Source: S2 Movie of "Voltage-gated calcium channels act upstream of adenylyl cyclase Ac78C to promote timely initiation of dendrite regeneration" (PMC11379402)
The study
The authors use a pulsed UV laser to sever axons or dendrites of sensory neurons in living, unanaesthetised Drosophila larvae, and ask which early signals reach the cell body and whether they matter for regrowth.

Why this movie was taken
It is the representative axon-injury recording in the basic comparison of axon and dendrite cuts. It shows one ddaC (class IV, nociceptive) neuron expressing the calcium sensor GCaMP6f (grey, brighter when cytosolic calcium rises). The view is centred on the cell body; per the caption, the axon is towards the bottom. In this study axons were cut close to the cell body, with the laser set just strong enough to sever the neurite. Widefield microscope, single focal plane, about 3 frames per second; the printed clock runs from 0 to 60 s. Filters were switched as acquisition began and the cut was made during acquisition, so early brightness changes may be partly optical. Scale bar 10 µm.

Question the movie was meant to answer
Does calcium in the cell body change when the axon is cut, and if so when, where and for how long?

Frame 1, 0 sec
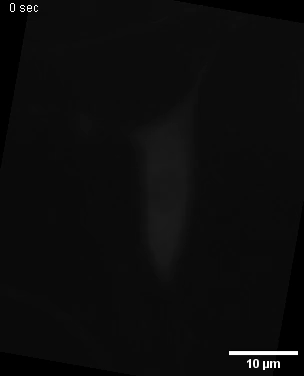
This ddaC neuron is a nociceptor lying just beneath the larval epidermis. Its branched dendrites detect harmful stimuli, and a single axon carries spikes to the central nervous system. The cell body tapers at both ends: two dendrite bases leave the upper corners, one continuing as a thin process, and the lower tip narrows toward the axon, which is too faint or out of focus to follow.

Like other neurons, it should hold cytosolic calcium near 100 nM, using pumps and exchangers against a roughly ten-thousand-fold gradient from outside, with a further store in the ER. Cutting the axon opens the membrane and can depolarise the cell, so calcium could enter at the wound and spread, enter the soma through voltage-gated channels, or leave the ER. Where and how fast GCaMP6f brightens should help separate these routes.

For now the neuron looks to be at rest. GCaMP6f is barely visible as recorded, and brightening shows a fairly even soma with no hotspot at the axonal end. The slightly dimmer middle is possibly the nucleus, if it holds less sensor. No cut is visible, and because filters were being switched, this dimness is not yet a secure calcium baseline.

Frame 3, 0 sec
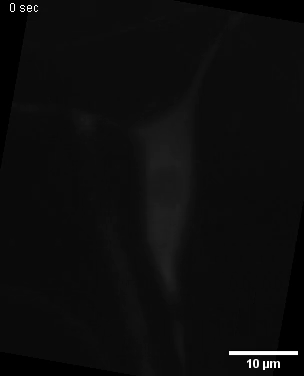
The neuron is starting to respond: by about 0.7 s GCaMP6f has brightened only slightly in the soma cytoplasm but roughly twofold or more in the tip toward the axon. Both dendrites and a stretch of axon, too faint to follow before, now stand out. The middle of the soma stays dimmer, which strengthens its reading as the nucleus, where calcium would have to arrive from the surrounding cytoplasm.

Thin neurites have much membrane for little volume, so if the cell is depolarising, calcium entering through voltage-gated channels would raise their concentration quickly. Simultaneous brightening at opposite ends fits that better than calcium diffusing from a wound. A blurred process beside the soma emerges as well; it appears to hang from a branch point on one dendrite, so it is probably a branch of this same neuron responding with the rest. The tissue background does not brighten, so filter switching explains little of this, although a small focus change could help reveal thin processes.

A dim gap separates the soma tip from the axon segment beyond. It could be the cut, but an axon dipping out of focus would look the same.

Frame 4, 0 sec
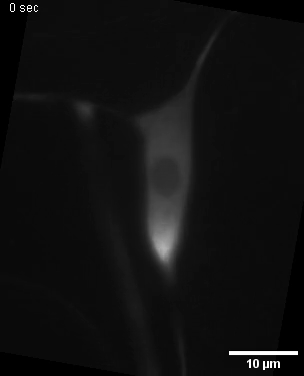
Calcium is now flooding the axonal end of the soma, while the dendrites light up independently. By 1 s GCaMP6f in the tip is about 13 times its starting level, fading over roughly 8 µm toward the nucleus, and the upper soma has risen only about 3.5-fold. A filter change could not build this gradient. It fits calcium entering near the axon base, through torn membrane or channels concentrated there, and spreading inward.

Diffusion from the wound cannot explain the dendrites. Both of them and the branch beside the soma are already about ten times brighter than at the start, more than the upper soma that lies between them and the cut. Depolarisation spreading through the cell and opening voltage-gated channels is the likelier cause, because thin neurites fill fastest; sharper focus may exaggerate the contrast. In class IV neurons hit by a focused laser, calcium entry depends partly on the L-type channel subunit Ca-α1D (PMC8390926).

The axon beyond the gap brightens too, so calcium rises on both sides of a probable cut. The nucleus, now a sharp dark oval, shows no comparable rise yet. The neuron and surrounding tissue also jerk together by about 1.6 µm toward the dendrite side, probably a twitch of the larval body wall.

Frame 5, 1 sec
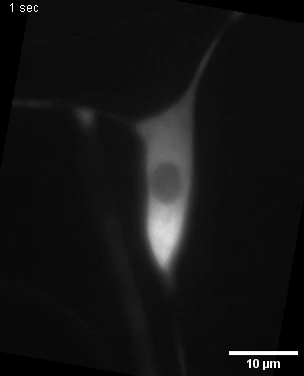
Calcium keeps entering at the axonal end and is sweeping through the soma. In a third of a second the half-maximal edge of the GCaMP6f rise advances about 5 µm, filling the cytoplasm up to the nucleus, although a shallow gradient from the tip remains. At the tip the rise is already levelling off, so supply outpaces local pumps and buffers or the sensor is nearing saturation.

The upper soma doubles in this step, rising almost evenly along its length. The dendrites and the branch beside the soma, which brightened earlier, gain little more. Calcium in the upper soma could therefore come from channels in its own membrane, from the dendrites, or past the nucleus; its even rise does not single out leakage past the nucleus.

The nucleus brightens too but stays darker than the cytoplasm. Calcium may be entering through nuclear pores, though out-of-focus cytoplasm above and below would add light. The nucleus also narrows the cytoplasmic path, which could slow the spread. A 5 µm advance this quickly is brisk for buffered diffusion, so continuing entry along the membrane or ER release may be helping. The tissue begins to relax from its jerk, carrying the neuron back by about 0.9 µm.

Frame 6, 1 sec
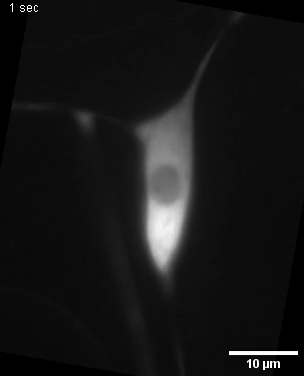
Calcium is now building up on both sides of the nucleus, with the steepest drop across the nucleus itself. GCaMP6f levels off in the axonal cytoplasm at about 15 times its starting value and climbs clearly in the upper soma, to about nine times. Relative to rest, the upper soma rises almost equally next to the nucleus and toward the dendrite bases. Its visible shading was there at the start and reflects cell thickness, so it is not a diffusion slope from the nucleus. An even rise suits entry through the upper soma's own membrane, calcium arriving from the already bright dendrites, or both, with leakage past the nucleus adding to it.

The step spans almost the cell's full width at the lower nuclear edge, so the nucleus probably leaves only a thin cytoplasmic shell for diffusion. ER packed around it could also buffer or take up calcium.

The signal now peaks between tip and nucleus, but this need not mean the source moved: the tapering tip is thinner and gives less widefield light. The nucleus rises roughly in step with the upper soma, so out-of-focus cytoplasm remains a plausible contributor. The dendrites and the branch beside the soma hold their early rise, showing a response that involves the whole visible arbor.

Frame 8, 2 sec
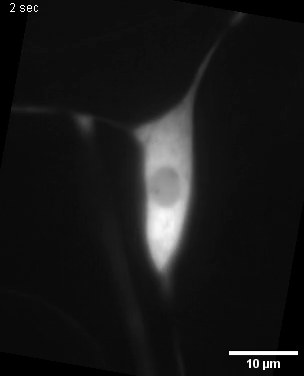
Calcium is now filling the half of the soma on the dendrite side, and the gradient along the cell is flattening. Above and beside the nucleus GCaMP6f reaches about 12 times its starting level. The axonal cytoplasm holds at about 15 times, in thick and thin parts alike, so the plateau is probably the sensor nearing saturation or a true balance of entry and clearance, more than clipping of the display.

The upper soma gains most early in this interval, then more slowly, and it rises evenly from the nucleus to the dendrite bases. The dendrites themselves stay level, having filled earlier. A diffusing front arriving only from the cut should have reached the near side first and the dendrites last, so the simplest account has two parts: heavy entry near the cut spreading through the axonal half, and channel entry over dendrites and upper soma during depolarisation. ER release could add to either.

The nucleus brightens with the upper soma and is now only slightly darker. Calcium probably enters through its pores, but the thin cytoplasm above and below it is likely filling too, so widefield light cannot separate them. Beyond the gap the axon dims from its early maximum, though focus could contribute.

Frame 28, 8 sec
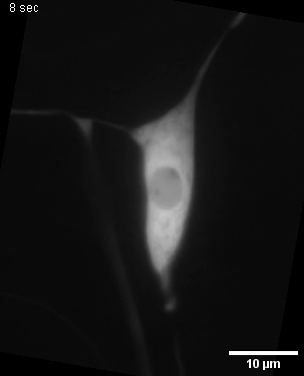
The neuron has passed its calcium peak and is starting to recover. GCaMP6f falls steadily in the axonal cytoplasm from about 2 s, while the dendrite side rises slightly to about 3-4 s before declining slowly. By 8 s the two halves nearly match. Calcium is therefore first being shared along the cell, then removed, so influx has probably dropped below clearance by pumps, exchangers, ER and mitochondria. Partial membrane resealing would explain this. Bleaching could add to the dimming but would not flatten the gradient.

The nucleus stays darker even with that gradient gone, which favours less sensor there over late calcium arrival.

About 5 µm beyond the soma, a small bright bulb appears at the end of the axon stump between 6 and 7 s, with the gap beyond it. It probably marks the cut end, swelling or sealing, or with local calcium still high. Its brightening against the falling soma suggests a local change, though a focus shift could also reveal it.

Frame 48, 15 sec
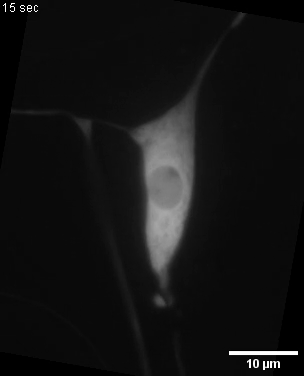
The neuron keeps clearing calcium slowly, and the whole soma now recovers together. GCaMP6f dims smoothly from 8 to 15 s on both sides of the nucleus, with no second rise, but the soma remains far brighter than at the start. GCaMP6f normally releases calcium in under a second, so this slow decline probably reflects calcium itself: pumps, exchangers and organelles working against a large load, or a residual leak at the wound. Bleaching may contribute. The nucleus dims in step, as expected if calcium exchanges through its pores, though overlying cytoplasm contributes light.

The axon stump is remodelling. Between about 9 and 12 s its bright end broadens sideways, then shifts about 1.5 µm to one side and slightly toward the soma, leaving a fainter spot behind. This supports physical change over a focus shift alone, perhaps membrane blebbing or cytoskeletal collapse during resealing. A dark spot separates it from the neck, so it may be a vacuolated stump or a detached fragment; its brightness could reflect retained calcium or accumulated sensor.

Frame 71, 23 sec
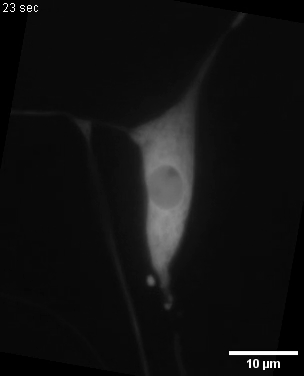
The neuron keeps lowering its calcium while the wound site sheds or reorganises material. GCaMP6f dims gradually and together in both halves of the soma, with no second wave. Slow clearance therefore still outweighs any remaining leak, though bleaching may contribute.

The bright bulb near the cut now looks like a fragment separate from the stump. It rounds up beside the axon, moves about 2 µm toward the soma between 19 and 20 s, then creeps further, ending about 3 µm from its starting point. This corrects my reading of its earlier shift as the stump itself remodelling. It probably holds sensor within a resealed membrane, although a thin tether could be out of focus, and autofluorescent laser debris is possible. Since the soma stays in place, the jump suggests local tissue recoil or release of tension rather than larval movement; pull by a neighbouring cell is also possible.

The real stump remains as a thin neck with a small, brighter hooked tip, perhaps a sealing end.

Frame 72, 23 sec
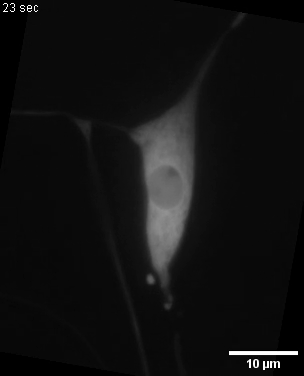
The neuron does not visibly change over this fraction of a second. GCaMP6f stays even on both sides of the nucleus and well above its starting level, so calcium is being cleared over many seconds, too slowly to show between neighbouring frames. The fragment beside the axon neck shifts only about 0.2 µm toward the soma, which fits its earlier creep but is too small to count as a new event. The hooked stump tip and the gap beyond it hold still.

The steady view does help with the nucleus. A darker patch near its dendrite-side edge is probably the nucleolus, a dense body that would exclude much of the sensor. Its contrast with the surrounding nucleoplasm suggests that some of the nuclear light comes from GCaMP6f inside the nucleus, not only from cytoplasm above and below. This modestly strengthens the case that calcium rose there too, though how much is still unclear.

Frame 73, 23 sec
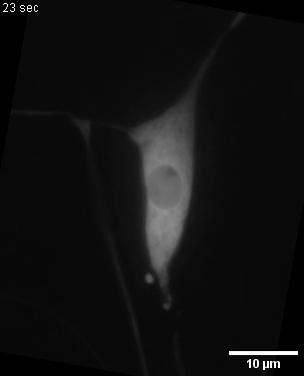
The neuron shows no new calcium event over this fraction of a second. GCaMP6f holds its level on both sides of the nucleus and in the nucleoplasm, with the probable nucleolus still dark, so the cell remains in the slow recovery already described. No fresh gradient has formed at the axonal end, which argues against a sudden reopening of the wound, although a small steady leak balanced by pumps would look the same.

The soma, nucleus, hooked stump tip and the fragment beside the neck all shift sideways together by roughly 0.1-0.2 µm. This is probably slight movement of the living larva's body wall carrying the cell along, and the sideways part of the fragment's displacement is therefore shared with the neuron. Its movement toward the soma is not shared: it gains another 0.1 µm or so while the stump tip stays level, continuing the 0.2 µm step just before. The fragment is thus still creeping relative to the neuron, by small steps in one consistent direction.

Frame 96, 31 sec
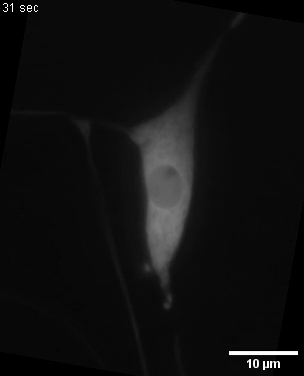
The neuron continues its slow recovery, while the fragment beside the axon neck abruptly loses most of its light. GCaMP6f dims slightly and together across both halves of the soma and the nucleus, with no new gradient at the axonal end. Calcium therefore probably still falls gradually as pumps and organelles outpace any leak, although bleaching could account for part of so small a drop.

Between 23 and 25 s the fragment dims, blurs and shifts toward the soma, ending about 1.5 µm nearer by 31 s. The soma stays sharp and in place, so this is again a local event. The fragment may have ruptured and lost sensor, or cleared its calcium, but it may also have tipped out of the focal plane. It becomes somewhat more compact by 31 s without regaining its brightness, which mildly favours real loss.

The hooked stump tip keeps its position and signal, so the stump shows no visible dieback yet.

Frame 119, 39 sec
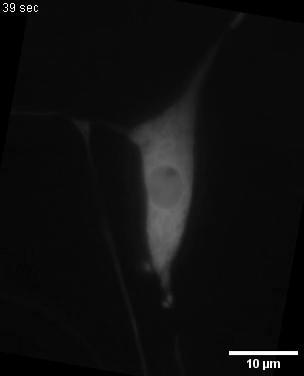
The neuron's slow recovery continues without a new calcium event. GCaMP6f dims slightly and smoothly in the soma cytoplasm and nucleus, yet stays about six times its starting level in the upper soma at 39 s. Pumps and organelles probably still outpace any residual leak. The dendrites, including the branch beside the soma, are fading as well. Since they shared the calcium rise, this fits recovery across the whole visible arbor. No unresponsive structure is in view to show how much bleaching or slight focus drift adds, so the rate should not be read directly as calcium clearance.

At the wound, the hooked stump tip becomes slightly more compact and sits roughly 0.2 µm nearer the soma, part of it a shift of the whole cell. This could be slight retraction or continued reshaping as the end seals, but it is too small to call dieback. The fragment beside the neck stays faint and hardly moves, which fits lasting loss of sensor or calcium, though a lasting tilt out of focus remains possible.

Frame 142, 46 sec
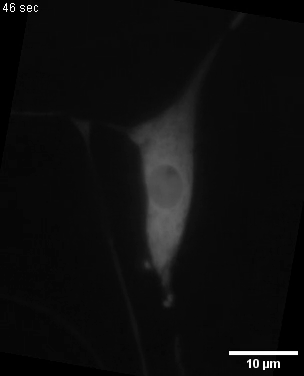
The neuron stays in its slow recovery, with no second calcium rise. GCaMP6f dims only slightly across the soma and nucleus and remains well above the starting level at 46 s, with the axonal half now keeping slightly more of its rise than the dendrite side. Clearance is slow, perhaps because a small wound leak nearly balances the pumps, or because mitochondria are handing back calcium they took up earlier.

The fragment beside the neck becomes more compact and somewhat brighter without moving much. Meanwhile the dendrite branch beside the soma broadens and loses peak brightness while its total light holds roughly steady, and the probable nucleolus loses contrast. Together these suggest a slight focus drift. They weaken my reading that the fragment had lastingly lost sensor or calcium; part of its earlier dimming was probably tilt or defocus.

The hooked stump tip holds its position, so the small shift I noted before has not continued as dieback. The axon beyond the gap remains a faint, unbroken segment; in other fly neurons, severed axons usually take hours to fragment.

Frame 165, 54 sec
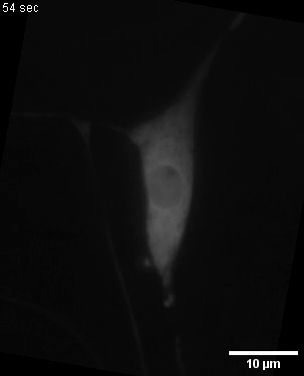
The neuron keeps recovering slowly, with no second calcium wave up to 54 s. GCaMP6f dims by about an eighth in the cytoplasm and nucleus over this interval. The axonal half is visibly brighter than the dendrite side, but most of that difference was already there at rest. Relative to the start it now retains about 20% more of its signal, up from under 10% at 8 s. That could reflect a small residual leak at the wound, or the dendrite end slipping slightly out of focus. The dendrite branch beside the soma dims by a similar amount, as expected if calcium is falling through the whole arbor, with bleaching contributing.

My comparison with the starting level needs some caution. The tissue background held steady as the response began, so the first frames are probably a fair resting level, but they cover barely half a second. The fall from the peak is secure; how far calcium remains above rest is less so.

The hooked stump tip holds its place, so the stump still shows no dieback. The fragment beside the neck blurs and fades slightly again with little travel, which fits tilt or defocus better than a fresh loss of contents.

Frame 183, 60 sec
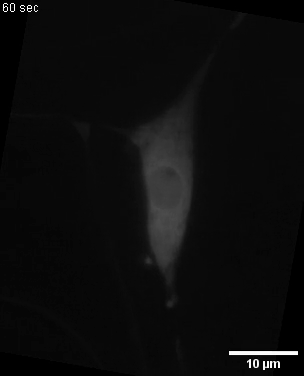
The neuron ends the minute still in slow recovery, with GCaMP6f down by about a fifth throughout the soma and nucleus since 54 s and no second wave. The dendrites fade more, and the branch beside the soma blurs almost out of sight. It belongs to the responding arbor, but so sudden a loss and blur points to focus drift, so little of this last dimming can be credited to calcium clearance. The fragment looks a little more compact, as a changed focal plane would make it.

The neck and hooked tip lean about 0.3-0.4 µm sideways while the soma and the axon beyond the gap hold still. The stump may be relaxing or being nudged by tissue, but it does not shorten, so no dieback is visible within a minute.

Overall, calcium rose in the opening second at the axonal end of the soma, in the dendrites and in the axon beyond the cut, filled the soma by about 2 s, peaked at roughly 2-4 s and declined over tens of seconds. Entry near the wound together with voltage-gated entry over the arbor fits best, though ER release could contribute. Full return to rest is not shown, and neither is any effect on regrowth.

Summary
This nociceptor keeps cytosolic calcium low with pumps, exchangers and internal stores, so a break in its membrane can let calcium rush in and also depolarise the cell. Within the opening second GCaMP6f brightened most at the axonal end of the soma, forming a gradient toward the nucleus. The dendrites and the axon beyond the gap brightened at the same time. By 1 s the dendrites had reached most of their maximum while the upper soma had made only about a fifth of its rise. The axonal half then filled, with a steep drop across the nucleus, and the dendrite side rose evenly to a peak at about 3-4 s, near 14 times its starting level. This order fits entry near the cut plus depolarisation opening voltage-gated channels across the arbor, with possible help from ER release; diffusion from the wound alone would not reach the dendrites first. Work on class IV neurons hit by a focused laser found Ca-α1D-dependent entry (PMC8390926). The halves nearly matched by 8 s, and GCaMP6f halved by about 30 s with no second wave, probably through pumping and uptake, although bleaching and late focus drift contributed. A gap in the axon, a hooked stump tip and a bright fragment marked the wound. The fragment moved toward the soma, while the stump showed no clear dieback by 60 s.

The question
Yes: somatic calcium rises after the axon cut, within about a second of the first frames, beginning at the axonal end and reaching the whole soma by about 2 s. The response is not confined to the soma: dendrites and the distal axon segment join within the first second. The frames around 1 s show the gradient best, and a filter change could not create it; the tissue background also stays steady. The rise lasts tens of seconds: the soma is still at about half its peak at 31 s and a quarter at 60 s. The movie answers "whether" and "where" clearly, but "when" and "how long" only partly. The cut itself is not seen, the resting level is covered for barely half a second, and return to rest is not shown. One neuron cannot establish how typical this is.

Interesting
1. The dendrites fill before the soma that separates them from the cut. That points to electrical spread and voltage-gated entry more than a purely chemical wave. I am fairly confident of the order, less so of the mechanism, because focus affects thin processes and no voltage is recorded. In the study's dendrite-cut movies the soma rose about elevenfold in the neuron without knockdown but only about twofold with Ca-α1D knockdown, which fits, though these are single cells. Fast imaging of an axon cut with Ca-α1D knockdown and a voltage sensor would test it.

2. The nucleus may slow calcium spread: at 1-2 s the steepest drop spans it. Nuclear calcium probably rises too, which could influence transcription. I am moderately confident about the step, less so about nuclear entry. Confocal imaging of nucleus-targeted and cytosolic sensors could test both.

3. A bright fragment beside the stump moves toward the soma, jumping about 2 µm at 19-20 s and then creeping on. It could be shed neuronal membrane pulled by tissue recoil or a neighbouring cell. The movement is secure; identity and cause are not. Membrane, epidermal and glial markers with fast z-stacks would help.

